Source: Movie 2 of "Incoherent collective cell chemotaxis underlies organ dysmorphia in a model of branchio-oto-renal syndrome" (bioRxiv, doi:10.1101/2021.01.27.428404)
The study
The authors use the zebrafish posterior lateral line to examine what the transcriptional co-activator Eya1 does in organ formation. The lateral line develops from a primordium, a group of about 150 cells that normally travels together from head to tail along the side of the embryo and leaves behind cell clusters that become sensory organs called neuromasts.

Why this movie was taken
It is the Eya1-deficient counterpart to a wild-type recording (Movie 1). The fish appears to be an Eya1 crispant (somatic CRISPR/Cas9 knock-out) carrying Tg[gSAG181A; SAGFF(LF)19A; UAS:RFP]. Green is EGFP from gSAG181A, which marks the posterior lateral-line primordium. Red is RFP driven by SAGFF(LF)19A, which in wild type marks rear primordium cells, forming and deposited neuromasts, and interneuromast cells. Live confocal time-lapse, one panel, recorded at 28°C; the embryo is anaesthetised and mounted in agarose. The printed clock runs from 0 to 495 min over 100 frames, about 5 min apart. No scale bar is visible, and the head-tail orientation is not labelled.

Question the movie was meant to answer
How does the primordium behave over time, in movement, shape and marker expression, when Eya1 is missing?

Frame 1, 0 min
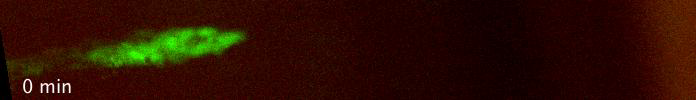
The posterior lateral-line primordium is a cohesive group of migrating epithelial cells. In wild type, its cells follow a stripe of Cxcl12a along the flank. Cxcr4b drives them forward, while Cxcr7b in the rear cells removes the ligand and so helps build the gradient that gives direction. Wnt signalling keeps the leading cells proliferative and mesenchyme-like; Fgf signalling behind them folds cells into apically constricted rosettes, which are deposited as neuromasts linked by thin chains of interneuromast cells. Eya1 acts with Six-family factors in placode-derived tissue, and the movie tests which of these behaviours, migration, shape or maturation of the rear, fail without it.

At the start, the primordium is still one compact, elongated EGFP-positive group, so losing Eya1 has not prevented its formation. It tapers to a point at one end, probably the leading tip facing the tail, with unoccupied flank ahead. A fainter EGFP-positive strand extends from the other end, perhaps trailing cells or early interneuromast cells. No RFP-positive cells stand out from the diffuse background and no deposited neuromast is visible. The rear programme may be impaired, but an early stage, slow Gal4/UAS reporter build-up or weak signal could explain this too, and crispants can be mosaic.

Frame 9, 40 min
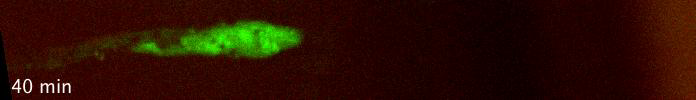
Without Eya1, the primordium still migrates as a cohesive group. Its tapered end advances steadily into unoccupied flank by about a third of the group's length in 40 min, confirming that end as the leading tip. The cells evidently still generate traction and read a directional cue, most simply through Cxcr4b and Cxcl12a, though mosaic knock-out could leave enough Eya1-positive cells to help.

The front is remodelling: the pointed tip turns blunt and ragged by 15 to 20 min, consistent with several leading cells protruding, then tapers again behind a broader body. The rear meanwhile thins into a narrow tail. A small EGFP-positive speck stays almost in place as the tail moves past it, perhaps a shed cell or fragment, and the faint trailing strand lengthens. Cells may be lagging and stretching, but no rounded cluster separates, so this is not neuromast deposition. Dark spots in the group could be rosette centres or dividing cells, which cannot be resolved here. RFP is only a trace, just above background in short stretches of the trailing strand, so the rear reporter is very weak, though 40 min is too short to call that a failure.

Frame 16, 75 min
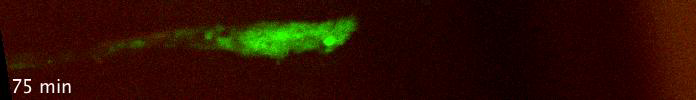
The Eya1-deficient primordium keeps migrating at about the same pace, its tip advancing roughly another third of the group's length, so traction and guidance hold up. Coordination within the group fluctuates more. The tip sharpens at 50 min, then the leading cells stretch ahead, joined to the main body by a narrow neck at 60 to 65 min. By 75 min the body has filled in behind them, so cell-cell adhesion probably transmits the pull and the front does not break away.

A rounded, intensely EGFP-positive cell or fragment travels with the front from 65 min. It could be a cell rounding for mitosis or one that is dying; no division or expulsion is visible.

At the rear, several small rounded EGFP-positive bodies appear from 55 min and hardly advance as the main mass moves on, so a few cells or fragments are lost piecemeal, with no compact proneuromast separating. From about 50 min a weakly RFP-positive stretch stands out in the thin trailing strand and moves forward almost as fast as the group. The rear reporter is therefore on in some trailing cells, which still follow, but at a very low level.

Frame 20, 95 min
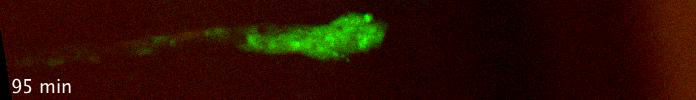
The Eya1-deficient primordium keeps its pace, its tip advancing about a fifth of the group's length in 20 min, while the front broadens from a slanted tip into a blunt, bulbous head and the body behind slims. Leading cells are probably rearranging or piling up, rather than pulling out in single file.

The intensely EGFP-positive cell stays compact until 85 min, then gives way to two adjacent bright bodies at 90 min that lie apart by 95 min. Roughly 25 min of rounding before the split fits mitosis, so leading cells may still divide, but fragmentation of a dying cell is not excluded.

The rear edge pulls away from the strand, yet faint strand patches move forward with the group while small specks stay put. Much of the strand therefore follows, and only the specks look shed. The weakly RFP-positive stretch keeps travelling there too, without clearly brightening, so the reporter is on in these followers but not building up as in a maturing neuromast. No proneuromast separates.

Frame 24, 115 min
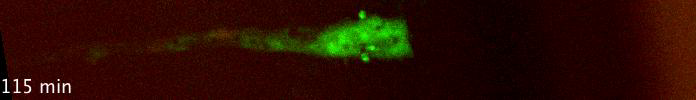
The Eya1-deficient primordium keeps its steady pace, its leading edge advancing about a fifth of the group's length in 20 min, but cells are now being expelled from the front. The two intensely EGFP-positive bodies present at 95 min stop advancing with their neighbours. One bulges from the margin by 110 min and lies just outside it at 115 min; the other gives way to at least two smaller bodies beside a dark gap. This favours death and extrusion over the mitosis I suggested earlier, though no death marker is present. In other work, eya1 mutant zebrafish lose placode-derived cells to apoptosis.

The rear of the main body narrows and dims and the strand closes up behind it, so mass concentrates in the front half. A weak RFP-positive patch in the strand becomes clearer from 100 min and moves forward, so the reporter is on in some trailing cells. No proneuromast separates. The straight front at 115 min is probably an image-tile edge.

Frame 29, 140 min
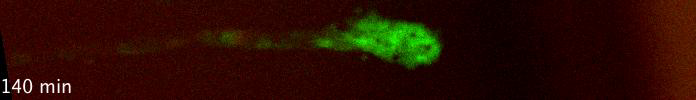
The Eya1-deficient primordium has now completed the extrusion. The two intensely EGFP-positive bodies outside its margins keep their position on the flank while the group slides past, and both fade almost completely by 140 min. Having lost attachment, they are probably dead cells losing or degrading EGFP, although drift out of focus could contribute. A smaller fragment inside is carried forward beside the dark gap until it can no longer be told apart, perhaps through dispersal or uptake by neighbours.

Migration continues, the front advancing about a third of the main body's length. Its rounded outline confirms that the straight edge at 115 min was artefactual. Dark spots persist there, but rosettes cannot be resolved.

At the rear, cells trail from the body in an uneven lobe and a narrow bright streak. In the strand, an EGFP-positive patch catches up with the slower, weakly RFP-positive patch, forming a brighter clump. Trailing cells may be gathering, but the clump still moves forward, so no neuromast has been deposited.

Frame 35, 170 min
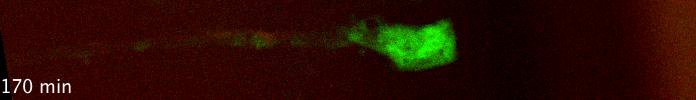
The Eya1-deficient primordium loses its steady pace. Until about 155 min its rear edge comes forward about twice as far as its front, so the main body shortens by about a fifth and deepens; then both ends brake almost together, with only the rear half still creeping noticeably. Leading cells reach out in a ragged, two-pronged edge at 155 to 160 min, but the protrusion is gone by 165 min and the front becomes nearly straight. A tile edge may again clip this margin, yet dark spots and an intensely EGFP-positive streak inside the group also slow, supporting real braking. Weaker traction or a poorly read Cxcl12a cue could explain it, as could a transient pause; no signal here separates these.

The upper margin indents from 155 min, suggesting that cells in the middle are buckling or rearranging under compression from behind.

A bright trailing cell or small cluster stands apart from the body by 145 to 150 min, then dims but keeps moving forward. Behind it, the weakly RFP-positive clump also advances, more slowly, so no neuromast has been deposited.

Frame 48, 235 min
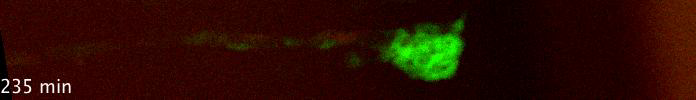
The Eya1-deficient primordium has essentially stalled, so the transient pause I allowed for at 170 min now looks unlikely. Its front gains less than a tenth of the body's length in 65 min, nearly all in a brief renewed advance of the whole body at 195 to 210 min, at about half the earlier pace. The rear draws in until about 225 min and the body becomes short, deep and rounded. The curved front argues against simple clipping by a tile edge. A leading-corner protrusion extends around 200 min, is lost by 215 min and reappears by 225 min, lengthening obliquely without pulling the body along. Protrusive activity therefore persists, but traction or guidance is probably failing; Cxcl12a signalling cannot be judged here.

A rear lobe pinches off by 210 min as a small EGFP-positive body that then drifts backward, so adhesion fails locally too.

In the trailing chain, weakly RFP-positive cells leave one EGFP-positive patch, reach the next by 200 min, then slow. The patch they left splits at about 210 min: part moves ahead, while the rest slips backward by about a third of the body's length and meets cells still coming forward. Some trailing cells thus reverse before the main body does. These small, elongated patches do not resemble a proneuromast.

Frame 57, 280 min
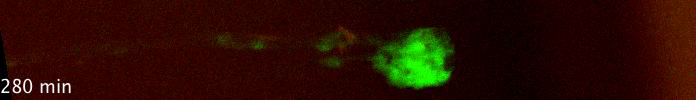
The Eya1-deficient primordium now passes from stalling to moving backward: from about 250 min its front retreats by roughly a tenth of the body's length and its rear shifts back too. The trailing chain still moves forward, so neither edge clipping nor stage drift explains this. The body shears as it goes. Its lower half moves backward while the upper half nearly holds, and a weak RFP-positive patch inside the upper part edges toward the front, so cells within the group no longer share one direction. The oblique leading protrusion collapses by 250 min; a lower corner pushes out at 265 to 270 min beside a notch, again without net advance. Leading cells therefore keep protruding but probably cannot hold traction or polarity. In other work, primordia lacking Cxcr4b or Cxcr7b likewise round up and stall (PMC1847803), but that pathway is not reported here.

The pinched-off EGFP-positive body drifts back until about 265 min, then halts beside the weakly RFP-positive cells. These gather from a streak into a more compact cluster that barely advances, while cells farther back close in. This might be an early attempt at clustering, but it is too small and loose to call a proneuromast.

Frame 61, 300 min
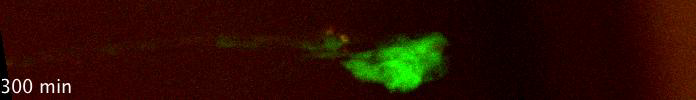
The Eya1-deficient primordium now reorganises along its axis, and its rear behaves like a front. From 285 min the rear margin draws out into a point aimed back at the trailing cells, reaching about 40% of the body's length backward in 20 min. The front retreats only slightly, so the rounded body stretches into a wedge. The lower leading corner is withdrawn from 290 min and only the upper corner holds position, while bright patches inside shift rearward. Upper cells still go the other way: the weak RFP-positive patch reaches the retreating front by 295 to 300 min. Rear cells therefore probably pull actively, beyond the backward slipping at 280 min, perhaps because polarity has been lost or reversed. In other work, a primordium meeting a gap in its Cxcl12a stripe can double back in a U-turn that keeps its leading cells in front (PMC1847803); here no doubling over is visible and the rear itself extends. Passive recoil along the trailing link remains possible.

The rear tip closes the gap to the trailing cluster, where the previously pinched-off EGFP-positive body joins its neighbours. The cluster's weak RFP resolves into two small spots, cells or fragments, rather than consolidating, so it still does not resemble a proneuromast.

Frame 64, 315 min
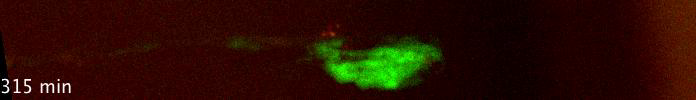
The Eya1-deficient primordium keeps extending backward and now rejoins its own trailing cells. A thin upper strand bridges to the trailing cluster by 305 min, the thicker lower rear lobe turns up to meet it by 310 min, and by 315 min they form one continuous mass around a narrow dark gap. The gap is more likely space between the two arms than a rosette centre. The lower rear lobe gains about a fifth of the body's length while the front loses only about a twentieth, and the lobe's bright bulk shifts rearward too. Near the front, the weak RFP-positive patch stops advancing and turns back with the retreating margin, so the last forward-moving cells in the body have now reversed as well. Cells are therefore probably still moving toward the rear, although contraction along the bridges could also pull them. Adhesion evidently remains good enough for the contact to hold so far.

The cluster's weak RFP breaks into three or more specks outside its margin, with less accompanying EGFP. They look more like fragments of dying cells than maturing neuromast cells, but no death marker is present. The next trailing patch still creeps forward, so opposing movements converge here.

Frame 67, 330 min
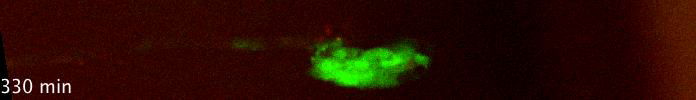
The Eya1-deficient primordium consolidates its reunion with the trailing cells by carrying its own mass rearward. The lower rear lobe slides beneath the trailing cluster until about 325 min, then its edge nearly stops, while the front retreats by about a tenth of the body's length and tapers into a small hooked tip. The bright lower bulk shifts backward as well, so cells are translocating, not merely stretching. Rearward traction or contraction through the restored contacts could do this, and the two cannot be separated here.

The gap between the arms closes by 325 min, supporting my reading that it was not a rosette centre. A second gap, between cluster and lobe, becomes enclosed and narrows as cells pack around it, so adhesion holds. A rounded EGFP-positive cell beside it at 330 min has no clear fate yet.

The RFP specks dim and dwindle outside the margin, as expected of degrading fragments, though focus could contribute. The next trailing patch barely creeps forward, and no proneuromast separates.

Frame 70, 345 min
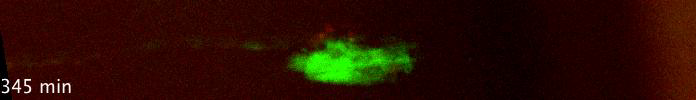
The Eya1-deficient primordium has now reversed as a whole: after barely moving until 335 min, its rear edge resumes travel and gains nearly a fifth of the body's length by 345 min, while the front withdraws by about a sixth. Because both ends and the bright lower bulk shift together with little change in length, collective rearward translocation fits better than stretching. The lower rear lobe narrows into a blunt point and moves past its former partners, so contraction toward the rejoined cluster now explains little; rear cells probably lead by their own traction, though their polarity is not reported here.

The upper cluster holds place or creeps forward with an RFP-positive speck, so cells shear past one another without separating. The enclosed gap opens rearward into a notch, arguing against a rosette, and the rounded cell blends into its neighbours without visible division or extrusion.

RFP specks persist outside the margin, weakening my reading that they were degrading. The trailing patch inches forward, narrowing the gap; no proneuromast separates.

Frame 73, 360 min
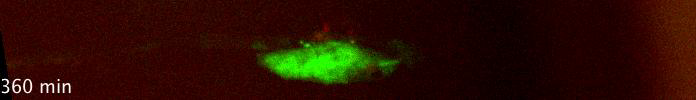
The Eya1-deficient primordium keeps migrating backward, and its polarity now looks reversed in shape as well as direction. The former rear advances steadily by about a quarter of the body's length in 15 min and sharpens into a smooth, pointed tip. The former front withdraws by only about a tenth and narrows into a thin tail behind a neck, leaving a faint EGFP-positive patch, perhaps lagging cells. The group therefore stretches as it moves, which fits traction from rear cells pulling the rest along. Whether they have acquired leader identity or a new Cxcl12a response is not reported here.

The notch below the upper cluster fills in, so adhesion holds. A small, compact EGFP-positive body brightens just outside that margin at 350 min, stays put, and gives way to two smaller bodies by 360 min, resembling the earlier extrusion and probable cell death.

The tip draws level with the next trailing patch, which dims, but fusion is not clear. RFP specks stay stationary outside the group, and no proneuromast separates.

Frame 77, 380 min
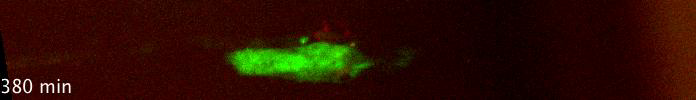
The Eya1-deficient primordium settles into steady rearward migration, now moving nearly as a unit. Its new leading edge travels about a quarter of the body's length in 20 min and its tail about a fifth, so the stretching I noted at 360 min has almost stopped and the cells at the tail are being pulled along. The leading tip broadens into a blunt front by 375 min, probably because more cells share the leading margin. This persistence fits re-established polarity better than elastic recoil, although no guidance or polarity signal is reported.

The faint EGFP-positive patch beyond the tail stays put as the gap widens, so these cells or remnants are being left behind; they are diffuse and lack detectable RFP, unlike a proneuromast. The new front slides past the nearest trailing patch, which is barely detectable, without clear fusion.

The small EGFP-positive body outside the margin is single again from 365 min and still bright at 380 min, which weakens my reading that it had fragmented. RFP specks remain stationary.

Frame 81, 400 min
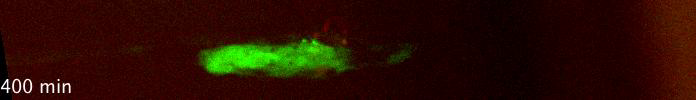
The Eya1-deficient primordium sustains its reversed migration but slows: the new front gains about a fifth of the body's length, with its 5-min steps shrinking to less than half by 400 min. The tail follows slightly less, so the group lengthens a little. The leading edge sharpens at 385 min, then broadens as cells build a lower bulge behind the tip by 395 min. Different leading cells probably take turns protruding, with less stable direction than a single tapered tip would give.

Lagging cells remain nearly stationary beyond the tail. Their EGFP becomes clearer and a faint thread toward them appears by 395 to 400 min, so some may be alive and still tethered, although better focus could explain this. They lack detectable RFP and remain too small to resemble a proneuromast.

The EGFP-positive body at the upper margin gives way to two smaller bodies from about 390 min, which revives my reading of fragmentation and probable death. A weak RFP tinge along the lower tail travels with the group.

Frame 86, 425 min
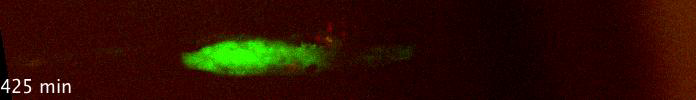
The Eya1-deficient primordium briefly pauses, then resumes its reversed migration, so the slowing at 400 min was not a second stall. Its leading edge holds until 405 min, then advances to gain about an eighth of the body's length by 425 min. The blunt front and lower bulge resolve into a tapered tip by 420 min, probably as the leading cells realign. The tail keeps pace but dims as mass gathers in the front half.

The lagging cells stay anchored at their far end while their patch dims and spreads toward the group, which fits stretching or dispersal more than clustering. The two EGFP-positive bodies hold position as the margin slides past and largely fade, again consistent with extruded, dying cells. One RFP-positive speck with some EGFP now drifts along with the group, so not all specks are stationary debris. Faint trailing patches ahead of the new front also shift away from it, suggesting these cells may have reversed too. No proneuromast separates.

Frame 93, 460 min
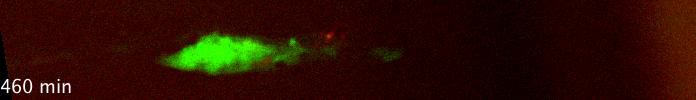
The Eya1-deficient primordium keeps migrating in reverse, but its cells coordinate unevenly. The leading tip hesitates from 430 to 440 min, then accelerates, gaining about an eighth of the body's length overall. During the hesitation a rounded lobe bulges from the upper shoulder and barely travels; it broadens into a hump as the tapered tip pulls ahead, probably because some cells crowd while others keep traction. No cell is expelled there.

The tail keeps pace but frays: a small EGFP-positive body on its upper edge stops advancing from about 450 min, and a faint patch is left behind the tail. The lagging cells lose their link toward the group by 440 min and compact into a small island, so retraction after detachment now fits better than dispersal. It lacks detectable RFP, so it does not resemble a proneuromast.

The partly EGFP-positive RFP speck follows until 440 min, then slips back, so my earlier drift was not sustained. The weak RFP along the lower tail does travel with the group. Trailing patches ahead no longer retreat, weakening my suggestion that those cells reversed too.

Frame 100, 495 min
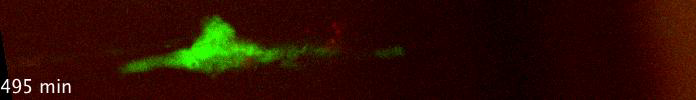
The Eya1-deficient primordium now pulls itself in several directions. Its leading cells advance by about a quarter of the earlier body length, fastest from 465 to 480 min, and stretch into a narrow process with a neck that partly fills by 495 min. The bulk barely translocates, and the tail stays behind and reconnects with the lagging patch, so the group elongates by about a quarter, or about 40% with the rejoined patch.

The upper hump sends a thin spike across the migration axis by 475 min, then broadens from 480 min into an EGFP-filled lobe as cells apparently follow. I attributed that hump to crowding; active off-axis protrusion now looks more likely. Traction thus persists while shared polarity or confinement to the Cxcl12a stripe probably fails, though neither is reported.

Weakly RFP-positive cells in the lower tail still creep forward; the outside RFP spot gives way to several stationary specks. The detached island remains small and in place. Over 495 min, migration stalled and reversed, and no proneuromast was deposited.

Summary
The posterior lateral-line primordium is an epithelial collective. In wild type, Cxcr4b and Cxcr7b steer it along Cxcl12a, while Wnt and Fgf separate leading cells from rosette-forming rear cells that become neuromasts. In this Eya1-deficient embryo, the primordium formed and advanced cohesively until about 155 min, drawing a thin chain of trailing cells behind it. Bright EGFP-positive bodies left its front at 95–140 min, probably dying cells. The group then braked, became short and rounded, and stalled through 235 min while still protruding, apart from a brief slow advance at 195–210 min. From about 250 min its lower half moved backward while upper cells held or still edged forward. From 285 min its rear extended toward the trailing cells, rejoining them by 315 min. From 335 min the whole group migrated in reverse, led by its former rear, and reached flank it had occupied at the start. By 495 min it had a narrow leading process, an off-axis lobe and a frayed tail. Adhesion mostly held, but no proneuromast separated.

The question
Without Eya1, this primordium starts migrating but does not sustain direction: it advances (0–155 min), stalls (170–235 min), then reverses (300–495 min). Its forward pace is about 60% of that in the wild-type recording, assuming equal magnification, and over the whole movie its centre ends only about a quarter of its starting length ahead. The wild-type primordium moves steadily and leaves a neuromast, clearly separated by about 230 min. Shape here changes from tapered to rounded, wedge-like and finally branched. EGFP persists, so primordium identity, as this marker reports it, is not lost. RFP stays weak, limited to a few trailing cells, a patch inside the group and outside specks, whereas wild-type rear cells and the neuromast become bright enough to saturate the display. The rear programme therefore looks strongly reduced. One probably mosaic crispant beside one control cannot establish cause or mechanism.

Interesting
First, the primordium reverses along its earlier route at roughly its forward pace. In known U-turns at a gap in Cxcl12a, the group doubles over and its leaders stay in front (PMC1847803). Here no doubling over is visible, and a weak RFP-positive patch near the retreating front at 300 min stays toward the back of the reversed group. Polarity may have flipped, or contact with trailing cells may have sustained the turn, although backward movement began before contact. I am confident of the reversal, not of its cause. Image Cxcr4b and Cxcr7b, a Cxcl12 sensor and Wnt/Fgf reporters, and ablate the trailing cells before contact.

Second, EGFP-positive bodies leave the group and fade, which could mean cell death and loss of leading cells before the stall. The authors' TUNEL staining also supports apoptosis. Confidence is good for extrusion, moderate for death, and low that this causes the stall. Combine a live caspase reporter or Annexin V with nuclear tracking, then block apoptosis.

Third, protrusion continues while the group stalls, and an off-axis lobe grows at 475–495 min. Traction may be uncoupled from shared polarity, or Cxcl12a confinement may fail. Confidence in the mechanism is low. Image actin and the Cxcl12a stripe, and transplant wild-type cells into the front.

